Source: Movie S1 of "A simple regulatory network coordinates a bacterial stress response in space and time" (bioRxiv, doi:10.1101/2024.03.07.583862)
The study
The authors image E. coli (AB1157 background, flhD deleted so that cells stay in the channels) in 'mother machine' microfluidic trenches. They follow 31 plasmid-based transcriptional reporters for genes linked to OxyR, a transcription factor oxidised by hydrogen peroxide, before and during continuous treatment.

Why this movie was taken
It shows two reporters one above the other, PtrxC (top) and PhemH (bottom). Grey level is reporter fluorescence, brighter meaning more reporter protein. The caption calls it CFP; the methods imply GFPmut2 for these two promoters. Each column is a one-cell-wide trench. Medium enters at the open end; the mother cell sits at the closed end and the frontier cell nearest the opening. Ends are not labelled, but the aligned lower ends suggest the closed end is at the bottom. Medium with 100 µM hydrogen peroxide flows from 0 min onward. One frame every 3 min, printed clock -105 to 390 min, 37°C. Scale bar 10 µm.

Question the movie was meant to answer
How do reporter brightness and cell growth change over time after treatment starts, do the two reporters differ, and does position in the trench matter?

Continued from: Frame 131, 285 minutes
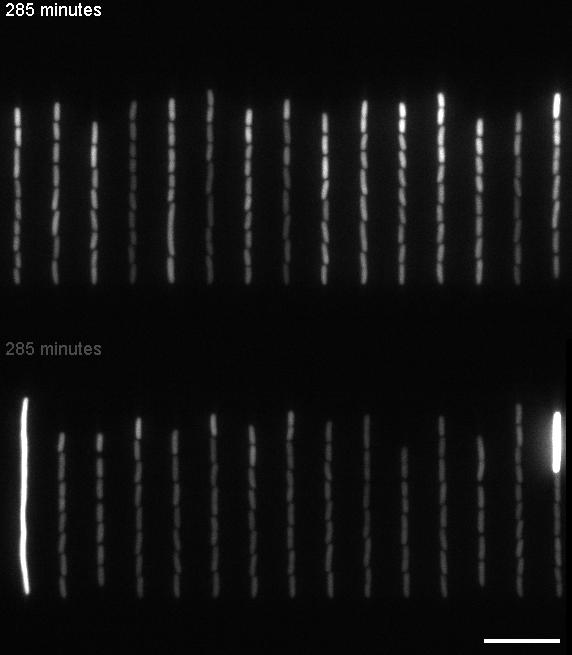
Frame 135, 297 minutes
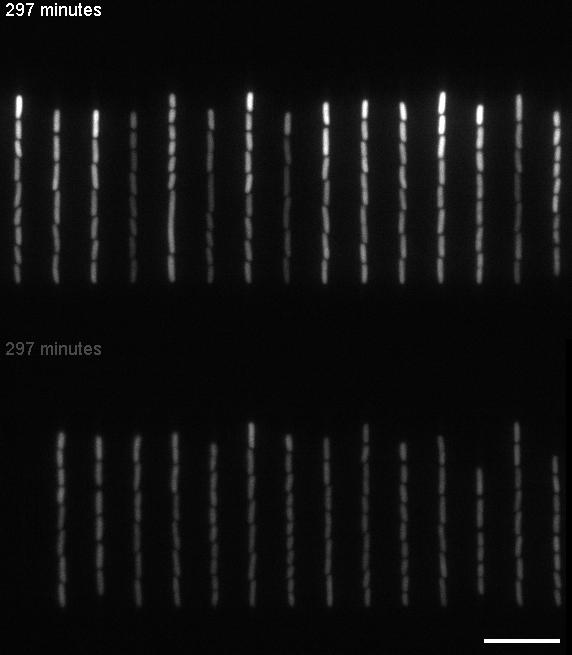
Both extreme PhemH responders have now left, and their high-expression state went with them. The trench 1 filament lengthened only about 4–5% from 285 to 294 min, slower still than before. With no cell behind to push it, it slid off the closed end by 291 min, its outer part bent to one side, and it was gone by 297. Flow probably dragged it out; the visible withdrawal argues against lysis in place. Its trench now shows no fluorescent cells, so even a mother lineage can be lost.

In the last trench, the saturated cell was expelled by 294 min. The cells it leaves behind remain dim and lengthened about 22% in 12 min (doubling near 42 min), so its failing growth and extreme hemH output were specific to that cell.

PtrxC continues its exposure cycle: frontier cells brightened in trenches 3 and 13, while the last trench lost its bright ones. In trench 5, a shielded cell near the mother grew from about 7 to 8 µm without visibly dividing and stayed moderate.

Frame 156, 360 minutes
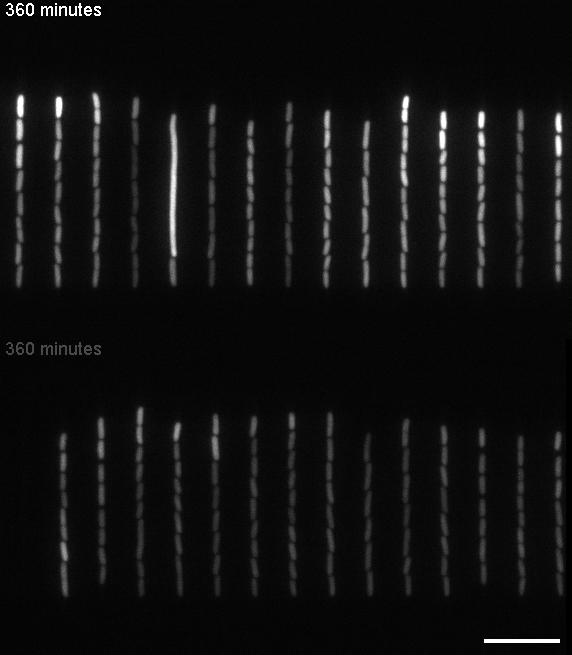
A long PtrxC cell in trench 5 kept growing after division failed, then became an extreme trxC responder. It lengthened from about 8 to 19 µm in 63 min (doubling near 54 min) without visibly dividing. It brightened slowly, reaching about 50% above its 297 min level by 351 min with a frontier cell still ahead, so frontier exposure alone did not start the rise. After that last cell left by 357 min, the filament brightened by another third within minutes, so exposure probably sharpened the response. Continued growth means new synthesis outpaced dilution throughout. As with the PhemH filament, division failure came well before strong induction, which fits internal damage building up, though the cause is not reported. The mother behind it stayed near 3.5 µm, having gained little since about 250 min, moderately bright, with no new cell between them. She has almost stopped growing, unlike mothers elsewhere.

Other PtrxC files continue the exposure cycle: bright frontier cells left trenches 7 and 10, while new ones appeared in 2 and 15. PhemH stays weak, with sporadic frontier rises and one modestly brighter shielded cell in trench 2. PhemH trench 1 remains empty.

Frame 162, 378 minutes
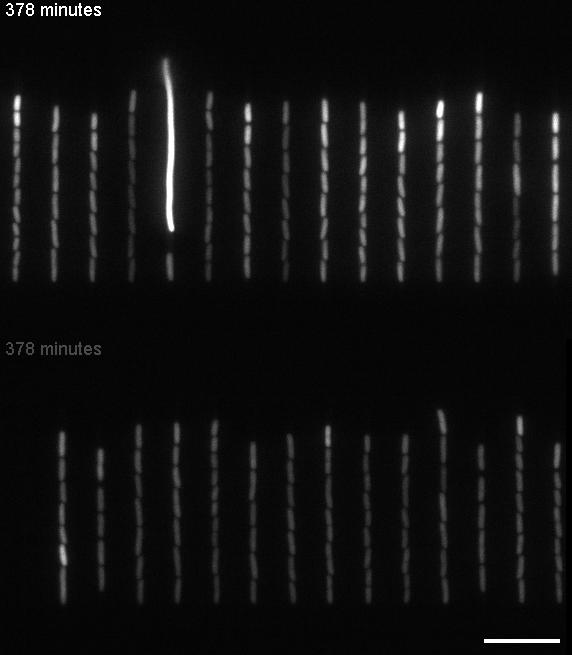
Continued growth is now carrying the trench 5 PtrxC responder out of its trench. The undivided filament lengthened from about 19 to 23 µm in 18 min (doubling near 60 min, slightly slower than before) and brightened further, nearing display saturation, so new synthesis still outpaces dilution. Between 375 and 378 min its inner pole pulled about 3 µm away from the mother while its outer end bent into the channel. Growth alone would not open that gap, so flow is probably dragging it out. The mother stays near 4 µm, supporting near-arrest, and remains fluorescent.

Shielded cells also respond individually. In dim PtrxC trench 14, an interior cell now outshines those ahead of it, and the cell beside the mother in PhemH trench 2 has brightened slightly further. Internal stress or reporter-dose differences could explain both.

The exposure cycle persists: PtrxC trenches 1 and 2 expelled bright frontier cells, and trench 7's outer cells brightened. PhemH shows only sporadic frontier rises, now in trenches 9 and 14.

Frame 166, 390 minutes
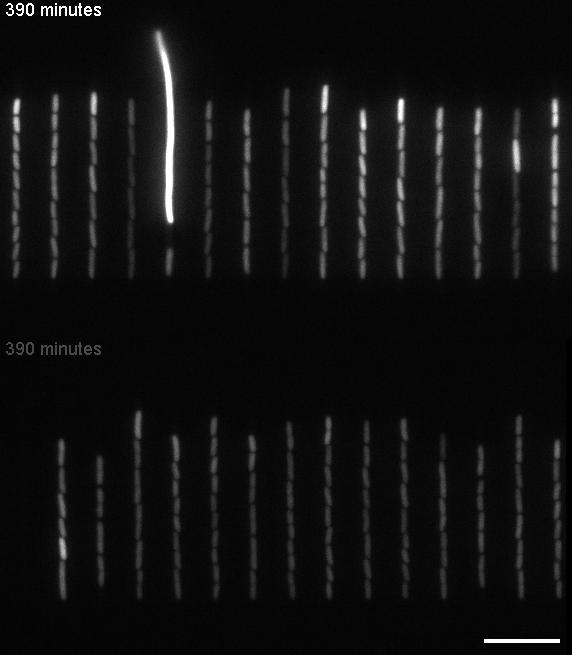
By the end of treatment, both strains are still growing and PtrxC's response is sustained but highly individual. The interior cell in trench 14 shows this best. It brightened sharply with dim cells still ahead of it, yet lengthened only about 5–8% in 12 min, while the dim cells behind gained about 21% (doubling near 43 min). Stalled growth accompanies rising trxC output here, as in the extreme PhemH cells; internal damage is plausible but not reported.

The trench 5 filament grew from about 23 to 25 µm without visibly dividing (doubling near 80 min), so its growth is slowing further. Its withdrawal from the near-arrested mother stalled after 384 min, weakening my view that flow is dragging it out.

PtrxC trenches 7, 12 and 13 lost bright frontier cells, while those in 3, 9 and 11 brightened. PhemH lost its bright frontier cells in 9 and 14, and their successors remain weak. Both strains' files double in about 42 min, as before treatment. The outermost PtrxC cells grow slightly slower, near 47 min against 39 before, so they seem to keep paying for exposure, while mothers stay mostly moderate, probably shielded.

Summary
Peroxide diffusing in from the medium probably oxidises OxyR, while cells nearest the opening scavenge it and shield those behind. Before treatment, both strains doubled in about 40 min, and frontier cells were slightly dimmer than mothers. Outer PhemH cells began rising at about -3 min and were threefold up by 3 min. PtrxC followed by 6 min, reached deeper, and showed a clear gradient by 18 min. Growth slowed mainly in the outermost two or three cells: briefly in PhemH, and in PtrxC to about 2% per 3 min from 6 to 18 min, against 5.5% before. Files were back to doubling in about 40 min by 18–30 min. Growth washed out PhemH's early responders by about 42 min. Their successors responded weakly, probably because raised defences limited OxyR oxidation. PtrxC settled into a cycle lasting to 390 min: cells induced as they approached the opening, left, and were replaced. Mothers stayed mostly moderate. Late on, individual cells broke this pattern. Undivided filaments became extreme responders in PhemH trench 1 (258–294 min) and PtrxC trench 5 (slowly from about 327 min, steeply after 357).

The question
The movie largely answers this. The promoters clearly differ: PhemH gives a fast, largely transient pulse, bright at 18 min and weak by 105 min except in occasional frontier cells, whereas PtrxC stays induced at 105, 270 and 390 min. Position matters for expression, since outer cells usually outshine mothers, but individual cells often break the rule. Position also matters for growth: outer cells slowed sharply at onset while inner cells barely did, then both recovered. Only the outermost PtrxC cells stayed slightly slow (doubling near 47–50 min, against 39 before). This agrees with earlier work in which the same dose halted the outermost one or two cells and interior cells recovered quickly [PMC10935545]. Peroxide and OxyR oxidation were not measured, so scavenging is inferred here. Each strain is one field, peroxide may not have reached both at the same moment, display saturation hides the highest expression, and stable reporter reports shutdown late.

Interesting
1. Division failure preceded extreme induction in both filaments, and both rose slowly behind other cells before brightening steeply once uncovered. PhemH trench 1 was undivided and dim at 231 min, about 60% brighter at 252 min, and very bright by 270 min. Damage may block division and raise internal stress, with exposure then amplifying it. The order is clear in these two cells; the cause is uncertain. An SOS reporter beside PhemH or PtrxC, with and without sulA, would test it.

2. Some cells lit up behind dim neighbours while their growth faltered: PhemH's last trench (243–285 min) and PtrxC trench 14 (366–390 min). This suggests internal failure, such as lost scavenging, rather than local exposure. I am confident of the pattern, not the cause. An intracellular peroxide sensor plus a constitutive plasmid reporter would separate stress from plasmid amplification.

3. Dim PtrxC lineages (trenches 4, 6, 8, 14) stayed dim for hours yet remained inducible. Inherited low plasmid copy number is likely but unproven. A chromosomal reporter should abolish these lineages if so.

